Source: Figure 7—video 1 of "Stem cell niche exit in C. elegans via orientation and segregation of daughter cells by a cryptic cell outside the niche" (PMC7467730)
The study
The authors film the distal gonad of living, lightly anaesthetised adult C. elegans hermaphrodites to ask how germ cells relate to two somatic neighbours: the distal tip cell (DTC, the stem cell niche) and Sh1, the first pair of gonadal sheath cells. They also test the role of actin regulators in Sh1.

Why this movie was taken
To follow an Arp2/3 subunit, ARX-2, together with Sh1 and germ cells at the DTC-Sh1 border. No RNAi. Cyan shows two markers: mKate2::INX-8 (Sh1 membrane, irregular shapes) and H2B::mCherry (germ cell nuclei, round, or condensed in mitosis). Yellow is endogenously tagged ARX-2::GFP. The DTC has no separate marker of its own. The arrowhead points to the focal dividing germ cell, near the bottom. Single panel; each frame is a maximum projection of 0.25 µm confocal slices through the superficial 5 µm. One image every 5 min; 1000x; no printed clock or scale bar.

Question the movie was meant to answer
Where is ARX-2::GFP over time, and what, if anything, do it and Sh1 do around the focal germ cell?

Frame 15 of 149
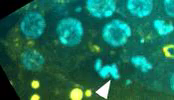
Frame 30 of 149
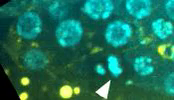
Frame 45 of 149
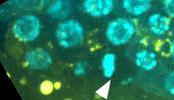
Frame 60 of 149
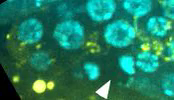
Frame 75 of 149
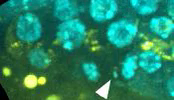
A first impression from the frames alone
ARX-2 builds up between sister cells after mitosis has ended and stays for the rest of the movie. Seen: at frame 15 a compact spot carrying both channels, with faint granular ARX-2, lies between the separated sister chromatin sets. The patch grows at 30, brightens at 45-60 and is a clump plus streak at 75. From 90 to 135 it is a large, constantly rearranging granular network. Meanwhile the sister nuclei decondense, so the strongest ARX-2 comes after telophase and outlasts any ordinary cytokinetic phase. Inference: Sh1 may insert an Arp2/3-rich structure between daughters after division, a delayed wedge rather than a mitotic response, or the site may be an actin-rich endocytic or engulfing zone. For the focal pair, an equivalent build-up could fall after the movie ends. Vesicle traffic, autofluorescence or structures at another depth remain possible.

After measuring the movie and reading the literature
Lasting actin-regulator cluster between two sister germ cells
In one living worm, a branched-actin regulator filled the space between one pair of newly separated germ cells (1 of 2 pairs seen) and was still there 45 minutes later, starting next to a bright ring already at the edge of that space; whether division caused it, and which cell made it, was not tested.

What was not tested comes first: whether division causes this signal, which cell makes it, and its depth. One sister gap of two, in one movie, shows it.

The signal itself is real. The movie holds ten images over 45 minutes. The neighbouring pair starts as two crescents about 4 um apart, consistent with anaphase sisters, and is about 6 um apart from the next image on. ARX-2 signal in the gap goes from none to +35 at 10 min, +69 at 20 min and +85 at 45 min, when 62% of the gap is bright and the nuclei have decondensed. Field brightness rises little, and nearby nuclei stay in focus. Among 10 to 18 other gaps between nuclei per image, none is comparably bright; several of the highest touch the same patch.

Where does it come from? A bright hollow ring is already at the proximal edge of the gap before the centre fills. I first read this as the ring breaking up and spreading. A direct test speaks against that: ring-side signal dips briefly and returns, while the central gap gains far more than was lost. Most of the rise is therefore new signal in view, beside an already active site. Another small spot is present on the other side at 5 min.

Does division cause it? The focal pair stays at background for 25 min after its first anaphase image; the neighbour was strongly labelled by then. Smaller ARX-2 clumps also lie between undivided cells, here and in the paper's still. This weakens a general post-division response. On the other side, no undivided gap away from the patch is as strong, and the two divisions sit in different places, so a response limited to cells under Sh1 stays open.

Whose structure is it? The gap has Sh1-level cyan, but ARX-2-rich pixels are not consistently richer in it. ARX-2::GFP is also reported in germ cell cortex and rachis, and a 5 um projection cannot separate these. The Sh1 marker is reported to shift Sh1 distally.

The nearest known result is the source paper: transient ARX-2 at the Sh1 edge growing between daughters, drawn only through cytokinesis. Its stills show part of this patch without comment. What remains new is one strong, late and lasting example; the searches made found no report of it. The next step is unprojected slices of the twelve ARX-2 divisions already scored, followed beyond 30 min and compared with non-sister gaps.

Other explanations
1. Delayed Sh1 wedge inserted after division (first reader): about 18%. For: lies in the cleavage plane, outlasts telophase, and is the only strongly labelled gap among 10-18 others per image; the paper reports Sh1 growth into furrows; Sh1 marker stays between cells in the Fig. 3 video. Against: focal gap negative for 25 min from first anaphase image, edge ring first, 1 of 2.
2. Germ cell cortical or rachis ARX-2: about 23%. For: the tag is endogenous, not Sh1-specific; ARX-2::GFP is reported as sparse puncta on rachis and germ cell cortices (PMC10112912); projection of 5 um; no clear cyan co-enrichment. Against: coarse bright network unlike sparse puncta, absent from other gaps.
3. Engulfment or macropinocytosis, including midbody uptake: about 11%. For: hollow ring; actin-driven midbody uptake in embryos (PMC5087666). Against: no cargo marker; ring at the edge; germ cells remain syncytial, so midbody release is not expected (established knowledge); no debris seen.
4. Depth drift or autofluorescence: about 6%. For: projection only, no untagged control, gut granules in view. Against: nuclei keep sharpness, no matching rise in far gaps, shape changes at every image.

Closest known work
Nearest: PMC7467730 (source; opened in passages): the same movie, reporting transient ARX-2 at Sh1's growing edge between daughters. What is left as new is only that in one neighbouring pair the signal is strong, late and lasting.
PMC10112912 (opened): ARX-2::GFP as sparse puncta on rachis and germ cell cortices; no division timing in passages read.
PMC9467509 (opened): follow-up on Sh1; possible aberrant engulfment of distal germ cells in a CED-1::GFP strain; no ARX-2 hit in passages returned.
PMC9473689 (opened): mKate2::INX-8 reported as an antimorph that moves Sh1 distally, so Sh1 here may be abnormal.
PMC5087666 (opened): actin-rich midbody uptake in embryos; different cells.
PMC7486116 (opened): commentary on the source; no ARX-2 result in passages read.
PMC6473838 and PMC7559772: seen in search lists only, not opened.

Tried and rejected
Global gain, gross focus change and duplicated frames do not explain the rise. A general property of sister gaps: not supported, focal gap empty, but follow-up is only 25 min and at a different site; the neighbour was already at +55 to +69 by 15-20 min. Assigning the signal to Sh1 by cyan failed. My earlier idea that the ring simply breaks up and spreads was tested and not supported: the ring-side bin dips only from 99 to 54 and returns to 108 while the gap gains about 240. Lumen tracking failed after t5. Box-scan top hits were gut granules, excluded by eye. Other movies cannot test ARX-2.

